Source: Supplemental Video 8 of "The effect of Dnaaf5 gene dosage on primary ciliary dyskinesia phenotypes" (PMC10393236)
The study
The authors made mice carrying a patient-derived missense allele (MIS, C498F) or a null allele of Dnaaf5, a cytoplasmic factor that helps assemble the dynein motors of motile cilia and flagella. They compare allele combinations in airway, brain ventricle, fallopian tube and sperm.

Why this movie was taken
It is the wild-type (WT/WT) example in a set of sperm tracing movies that also covers WT/MIS and MIS/MIS males. Sperm came from the cauda epididymis and were recorded with a Hamilton-Thorne computer-assisted sperm analysis system (CASA; logo at lower left). It is a single panel: sperm appear bright on a dark background, with coloured lines and dots overlaid on them. The meaning of the individual colours and of the blue rectangle is not given. Coloured lines are already drawn in the first frame. It is not stated whether this sample was treated with 8-bromo-cAMP, which was used in capacitation tests. There are 45 frames; frame interval and scale are not given.

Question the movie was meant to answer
What share of the sperm from a wild-type male move, and what paths do they follow, as a reference for the other genotypes?

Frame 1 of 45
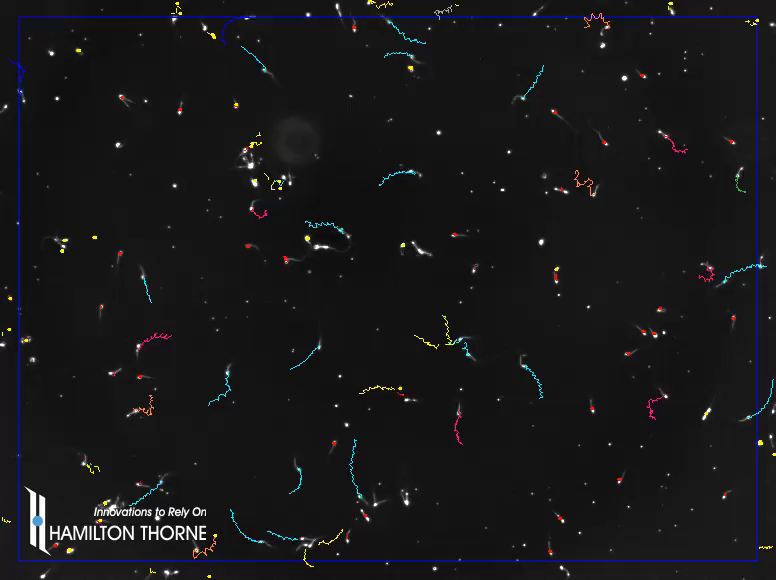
These are mature mouse sperm from the cauda epididymis, each a compact head driven by a long flagellum. In the flagellum's axoneme, outer and inner dynein arms burn ATP to slide neighbouring microtubule doublets, and regulated sliding becomes a travelling bend that pushes the cell forward. DNAAF5 acts earlier: it helps preassemble those dyneins in the cytoplasm while the flagellum is built in the testis. Swimming here therefore tests whether the motors were supplied properly, and this wild-type male sets the reference for motile share and path shape.

A single frame cannot show movement, but the tracking overlay suggests a mixed population. Many sperm are linked to long paths, some nearly straight, others gently arced, tightly curled or jagged. The fine zigzag probably records the head swinging with each flagellar beat, and curvature probably reflects unequal bends to either side. Several paths extend from the head, away from the tail, so they probably show where the cell will swim. Many other sperm with visible tails carry only a compact mark on the head, suggesting little or no progress even with normal Dnaaf5. That could reflect death, handling damage, sticking or quiescence. A few clumped sperm may be mechanically hindered, and their tracks are less trustworthy.

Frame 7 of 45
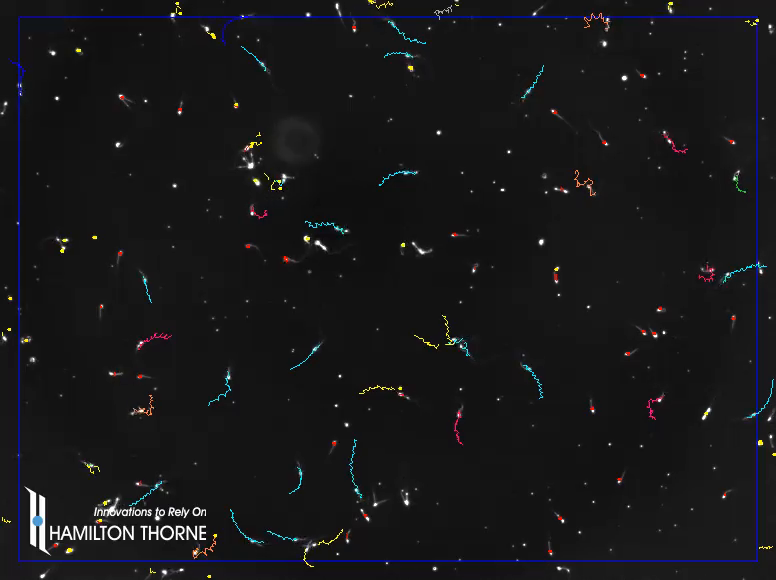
The motile sperm are now swimming under their own power. Several heads have advanced a short way along paths already drawn, trailing their flagella, which supports reading the overlay as the complete route rather than growing history. They travel in different directions while neighbouring sperm and debris stay put, so bulk fluid flow cannot explain the movement. Dynein-driven bends along each flagellum probably supply the thrust. The progress is small compared with most path lengths, and without a frame interval it cannot be turned into a speed.

Many compactly marked sperm hold position, consistent with the non-progressive fraction suspected earlier. Two bright, untracked sperm near the centre show that failure to progress need not mean dead motors. One swings its head to one side until frame 5, then starts back. Another, nearly straight at frame 1, folds into a V by frames 4 to 6 and begins to open again, all in place. Both are probably bending actively while stuck or entangled. Another cell follows a short track toward the start of a separate one, possibly a single route split in two, which would distort path counts.

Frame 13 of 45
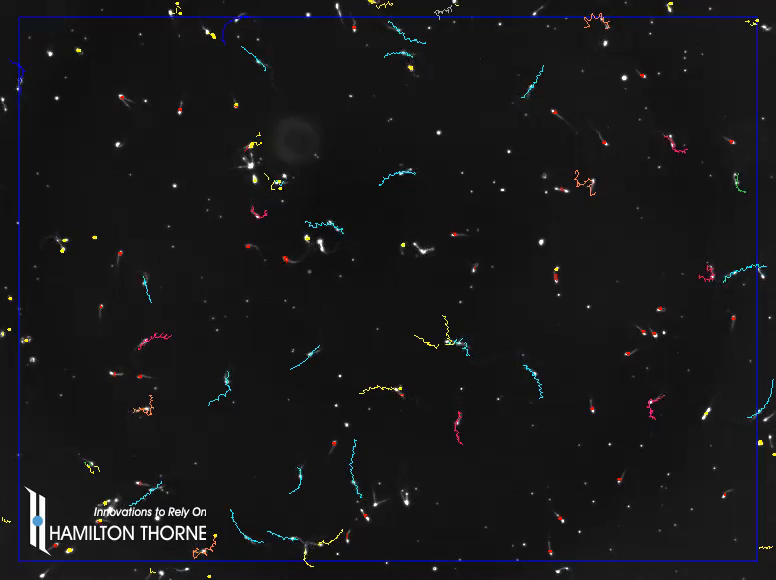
The flagella keep driving the progressive sperm headfirst along their own routes. Heads near the centre advance a little further in different directions, while small debris and compactly marked sperm stay in place, so the mixed population persists with no visible recruitment of still cells.

The bright, untracked sperm near the centre gives the clearest view of a working flagellum without much progress. Its head swings toward one side, pauses near that extreme around frames 9 and 10, then reverses and passes its starting angle. That reversal argues against passive rotation and suggests active bending, probably with the cell tethered or its tail caught. The V-shaped sperm opens only partly, then folds again by frame 13. Dynein-driven sliding can therefore persist in cells that make little headway, and progress alone would underestimate the share with working motors.

The sperm on the short track has now reached the start of the neighbouring path, strengthening the view that one route was split. Two sperm with meeting tracks nearby now swim almost head to tail and could likewise be confused, so path counts there are not cell counts.

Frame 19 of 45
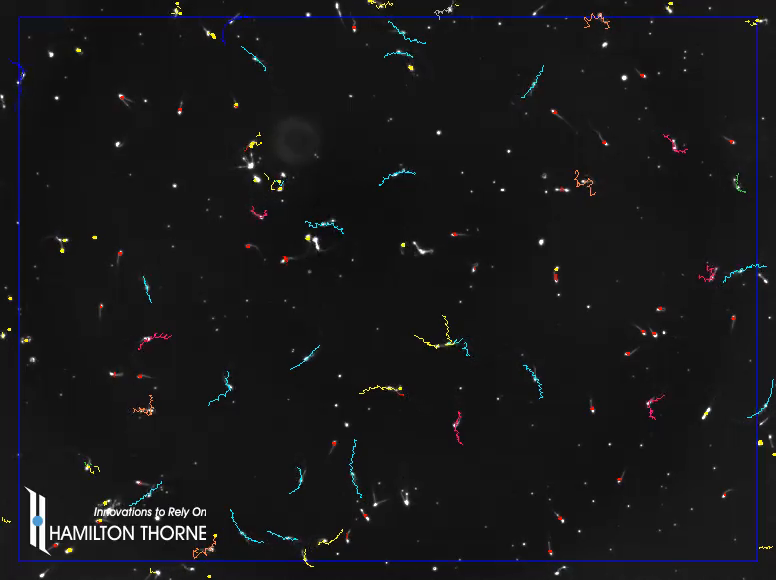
The motile sperm sustain headfirst travel, their flagella supplying thrust with no obvious stalling. Well-separated sperm each advance by a small fraction of their drawn routes, some on nearly straight paths and others on wiggling or curved ones. That pace roughly fits routes spanning the whole clip.

The bright, untracked sperm tilts toward its marked neighbour until frame 17, then swings back close to its starting angle. It has now turned back from its neighbour around frames 5, 13 and 20, so it repeats one full swing every seven or eight frames. The V-shaped sperm folds and opens at a similar rate, opening around frame 16 and folding again by frame 19. Such a steady rhythm is expected of flagellar beating, not of chance jostling. Beside the pair, a compactly marked sperm changes the curve of its long tail while its head rocks about its mark. At least one cell in the marked non-progressive group therefore probably has working dyneins, so these cells cannot all be called dead or quiescent.

At the meeting tracks near the centre, a sperm crosses the gap and enters the neighbouring path, so one swimmer probably accounts for more than one track segment there.

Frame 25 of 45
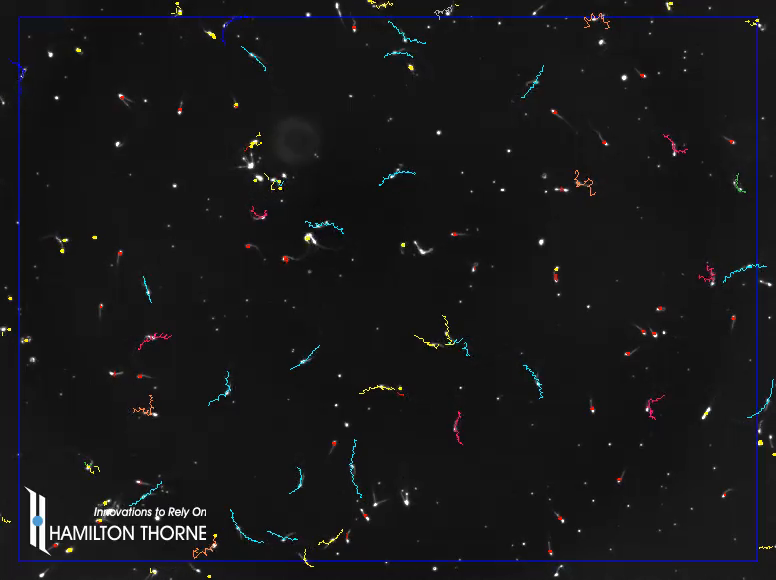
The progressive sperm keep swimming headfirst, with no visible shift of cells between the moving and non-moving groups. The sperm that reached the end of its short track has now clearly moved along the neighbouring path, strong support for one swimmer's route having been split. Cells on nearly straight paths and on coarsely zigzagging ones both gain ground, so large side-to-side head swings can coexist with useful thrust.

The bright, untracked sperm turns over several frames toward its marked neighbour until their images merge, while a faint tail appears, arcing away behind. Its flagellum is probably bending strongly while something restrains the cell, although a turn out of the focal plane could add to the change. The nearby compactly marked sperm bends its long tail again with its head nearly fixed. That tail reaches toward the pair, so entanglement is plausible, and some of its bending could be pulled by a neighbour. This softens the earlier inference that its own dyneins must be active.

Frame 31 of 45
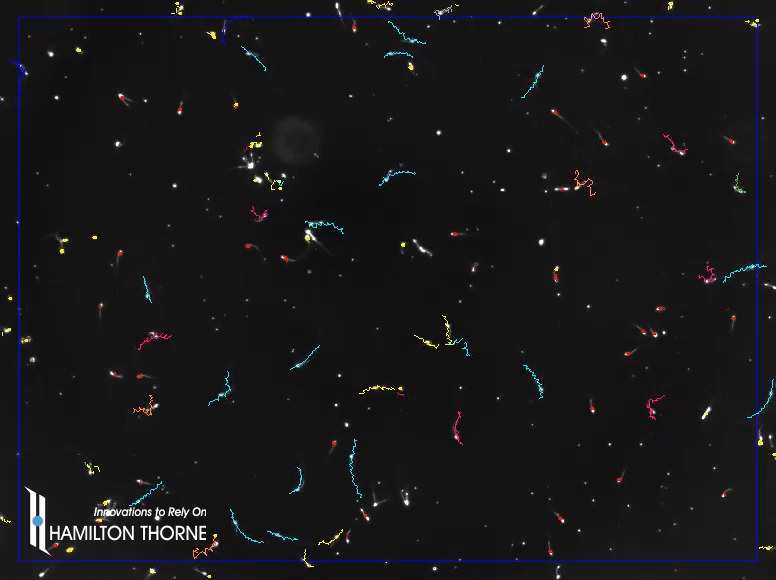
The progressive sperm keep converting flagellar beating into forward travel, and several on gently curved or nearly straight routes are now well toward the path end. Their headings stay independent, with no visible recruitment of still cells.

The restrained, bright sperm swings away from its marked neighbour, stands apart around frames 26 to 28, then leans back, and its head now passes alongside and slightly beyond that neighbour. The earlier merging was therefore temporary overlap rather than lasting head-to-head attachment. The cell is also creeping forward with successive swings, so it is hindered rather than fixed. The nearby long-tailed sperm throws its head outward again near frames 29 and 30. Its rocking takes eight to nine frames, slower than the roughly seven-frame swing of the restrained sperm, so it probably beats with its own dyneins instead of simply being tugged.

To the other side, the V-shaped sperm tightens its fold until frame 27, then snaps open within about three frames into a nearly straight line while staying in place. This argues against a rigid hairpin deformity and continues the regular folding seen earlier, although rolling could also flatten the apparent bend. Wild-type cells can thus bend actively without progressing, so lack of progress alone does not imply missing dyneins.

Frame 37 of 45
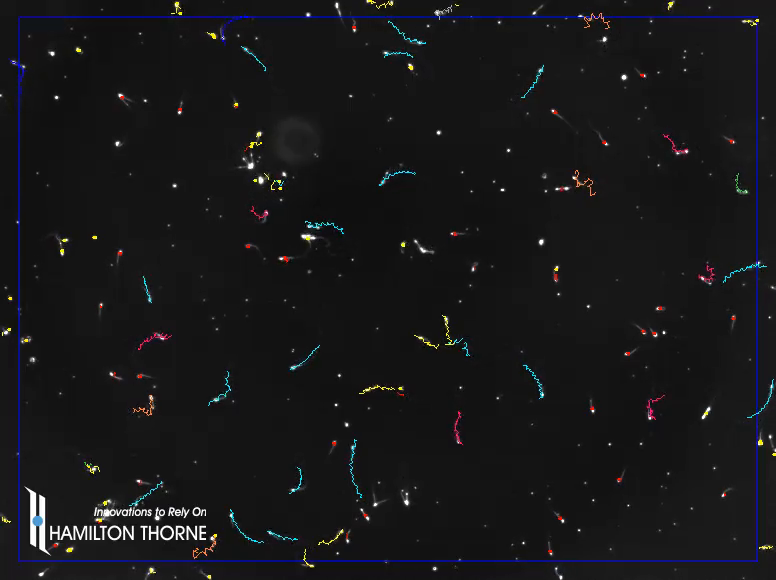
The restrained sperm near the centre is swinging across its marked neighbour. The two stay overlapped from frame 31 onward, and by frame 37 its head projects past the far side while its tail hooks back behind. At frame 25 the head still lay on the near side, so repeated beats have moved the cell forward over its neighbour, slowly and against some restraint. The long-tailed sperm beside it rocks outward again, a little slower than the restrained cell, which favours its own beating.

The V-shaped sperm, which had opened nearly straight, folds again by about frame 34 and partly reopens by frame 37 without travelling. That keeps its regular cycle and strengthens the case for active bending, though rolling could still contribute.

Among the free swimmers, several on straight or gently curved paths have nearly reached the path end, as expected if the routes span the clip. Crowding at the clump has mixed effects. One tracked sperm moves away along a short, crooked path, while another swims up to a bright, compactly marked cell and by frame 36 can no longer be told apart from it. It may have stuck there, or simply be passing over or under. Other marked sperm in the open stay put.

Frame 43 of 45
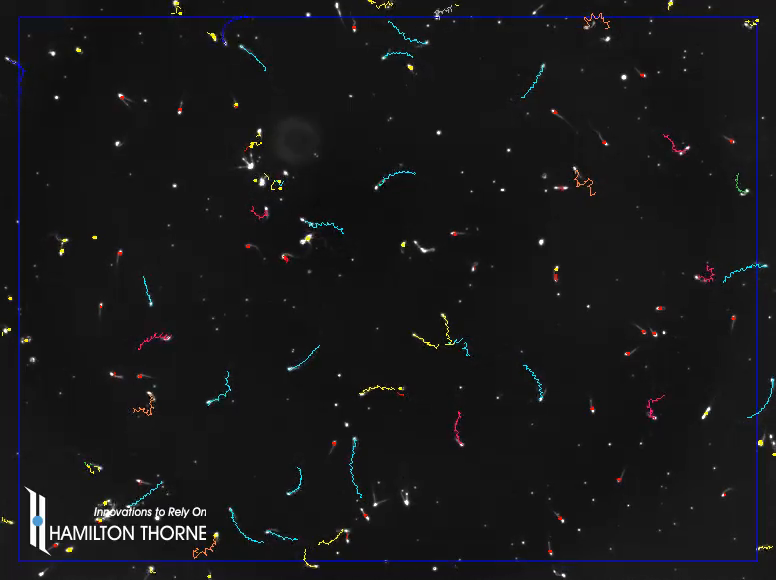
The progressive sperm keep swimming to the end of the clip, and on well-separated paths, straight, curved or coarsely zigzagging, the heads now sit at or very near the path tips. This strongly supports each long, unbroken line being close to a whole-clip route; split tracks cover only part of a swim. Sperm on coiled or jagged paths also keep moving but gain little net distance, so wild-type flagella yield varied efficiency. In other mouse sperm, regular rolling straightens the path of an asymmetric beat, cells that do not roll circle, and occasional rolls turn them abruptly [PMC4354980]; similar differences probably act here.

The restrained sperm near the centre keeps its head beyond the marked neighbour and swings it from one side to the other, its body still lying across that cell. The long-tailed sperm beside them tilts again. The V-shaped sperm folds to its tightest at frame 41, then reopens in place. Another beat at the usual interval makes active, dynein-driven bending more likely, though rolling remains possible. At the clump, the swimmer that met the bright marked cell has not reappeared, consistent with lasting attachment but not proof of it.

Many compactly marked sperm still have not moved, and most of their tails keep the same shape. The wild-type reference is therefore a mixed population, in which non-progression alone does not reveal dynein loss.

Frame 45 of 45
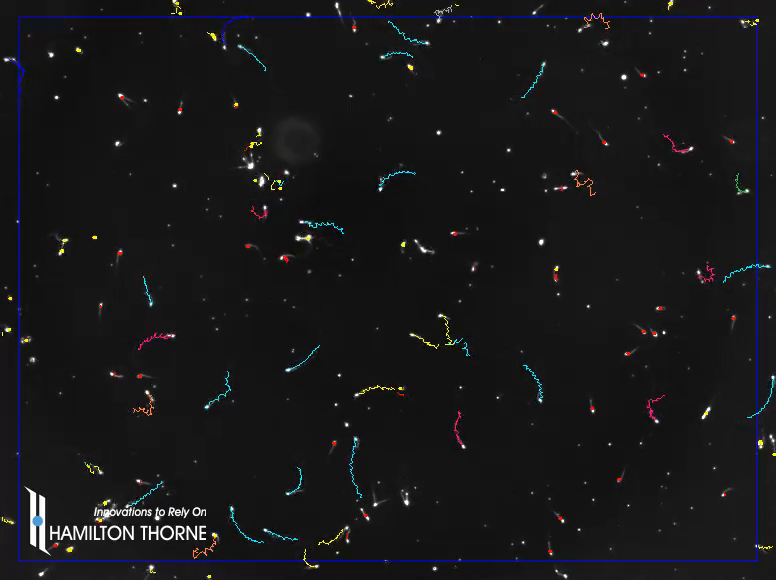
The wild-type flagella are still driving progress at the last frame: well-separated sperm, including one with a coarsely zigzagging path, take a final short step to or just past the path tip. Near the upper centre, the head on a gently arced path shifts sideways more than forward, as expected if each beat swings the head about the swimming axis.

The restrained sperm keeps turning about its marked neighbour, its head now clear on the far side from where it started. Over the clip it has shifted a little over half the net distance of a typical free swimmer, so it was slowed rather than held fast. A faint tail curves behind it, still consistent with beating against a restraint. The V-shaped sperm opens slightly further, still in place.

Many wild-type sperm progress with varied path shapes, while many others do not, even with normal Dnaaf5. Dynein defects in the other genotypes must therefore be judged against this background, and path count should not stand in for cell count.

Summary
Mature sperm swim when axonemal dyneins slide microtubule doublets and the flagellum turns that sliding into travelling bends. DNAAF5 helps preassemble these motors while the flagellum is built. Both swimming and non-progressing wild-type sperm are present from frame 1, with no visible recruitment of still cells through frame 45. By frame 7, swimmers move headfirst in independent directions while neighbours stay put, ruling out bulk flow. Between frames 13 and 31 they advance steadily along nearly straight, arced, zigzagging or coiled routes, and by frames 43 to 45 well-separated heads reach their path tips. Most long lines therefore show nearly the complete route from the start, although some swims are split into several segments. One clump swimmer is lost against a bright marked cell at frames 35 to 36 and may have stuck there.

Lack of progress does not always mean a still flagellum. A restrained sperm near the centre swings, and a V-shaped sperm folds and opens, each about every seven frames from the start. A long-tailed sperm rocks more slowly, every eight to nine frames. These steady rhythms probably report flagellar beats. The restrained sperm also creeps past its neighbour, so it is slowed, not fixed.

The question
Roughly 40 to 50% of the recognisable wild-type sperm travel: about 35 follow extended, curved or coiled paths, a similar number of clear sperm stay in place with compact marks, and a dozen or more clumped, unmarked or ambiguous objects make the share uncertain. Only a handful of the non-progressing cells visibly bend, so the share with any flagellar motion is a little higher. Paths range from nearly straight or gently arced to coarsely zigzagging, coiled or jagged, with the last two gaining little net distance. Comparing frames 1, 25 and 45 shows this best. The movie answers path shape clearly but motile share only partly, and it cannot give speed without timing and scale. As a contrast, in the matching MIS/MIS tracing movie nearly all marks are compact (3 of about 105 are extended, against 42 of about 112 track pieces here) and tails barely move. One field per genotype cannot set the size of that effect.

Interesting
1. Some sperm bend without progressing well (restrained, V-shaped and long-tailed sperm, frames 1 to 45). Tethering or a folded tail, rather than missing dyneins, may stop them. Loose, reversible attachment of beating mouse sperm to surfaces and to each other is known [PMC4354980]. I am confident about the bending, less about the cause. High-speed imaging with gentle release, non-stick chambers and viability staining would test this.

2. Wild-type paths vary widely, from straight to coiled or jagged. In other mouse sperm, rolling once per beat gives straight paths, no rolling gives circles, and sparse rolling gives abrupt turns [PMC4354980]. Bend asymmetry, calcium signalling or capacitation could also contribute. The variation is clear, but its cause here is a guess. Tracing flagellar waveforms and rolling in three dimensions, with and without 8-bromo-cAMP, would separate these.

3. Three sperm start close together near the lower centre at frame 1, then leave on diverging paths by frame 13; two central swimmers follow head to tail near frame 13 and part by frame 25; and a clump swimmer merges with another cell near frame 36. This could be chance crossing at different depths, or contact that redirects or captures swimmers. Confidence in interaction is low. Depth-resolved tracking, and comparing turning angles at encounters with those of isolated cells, would test it.

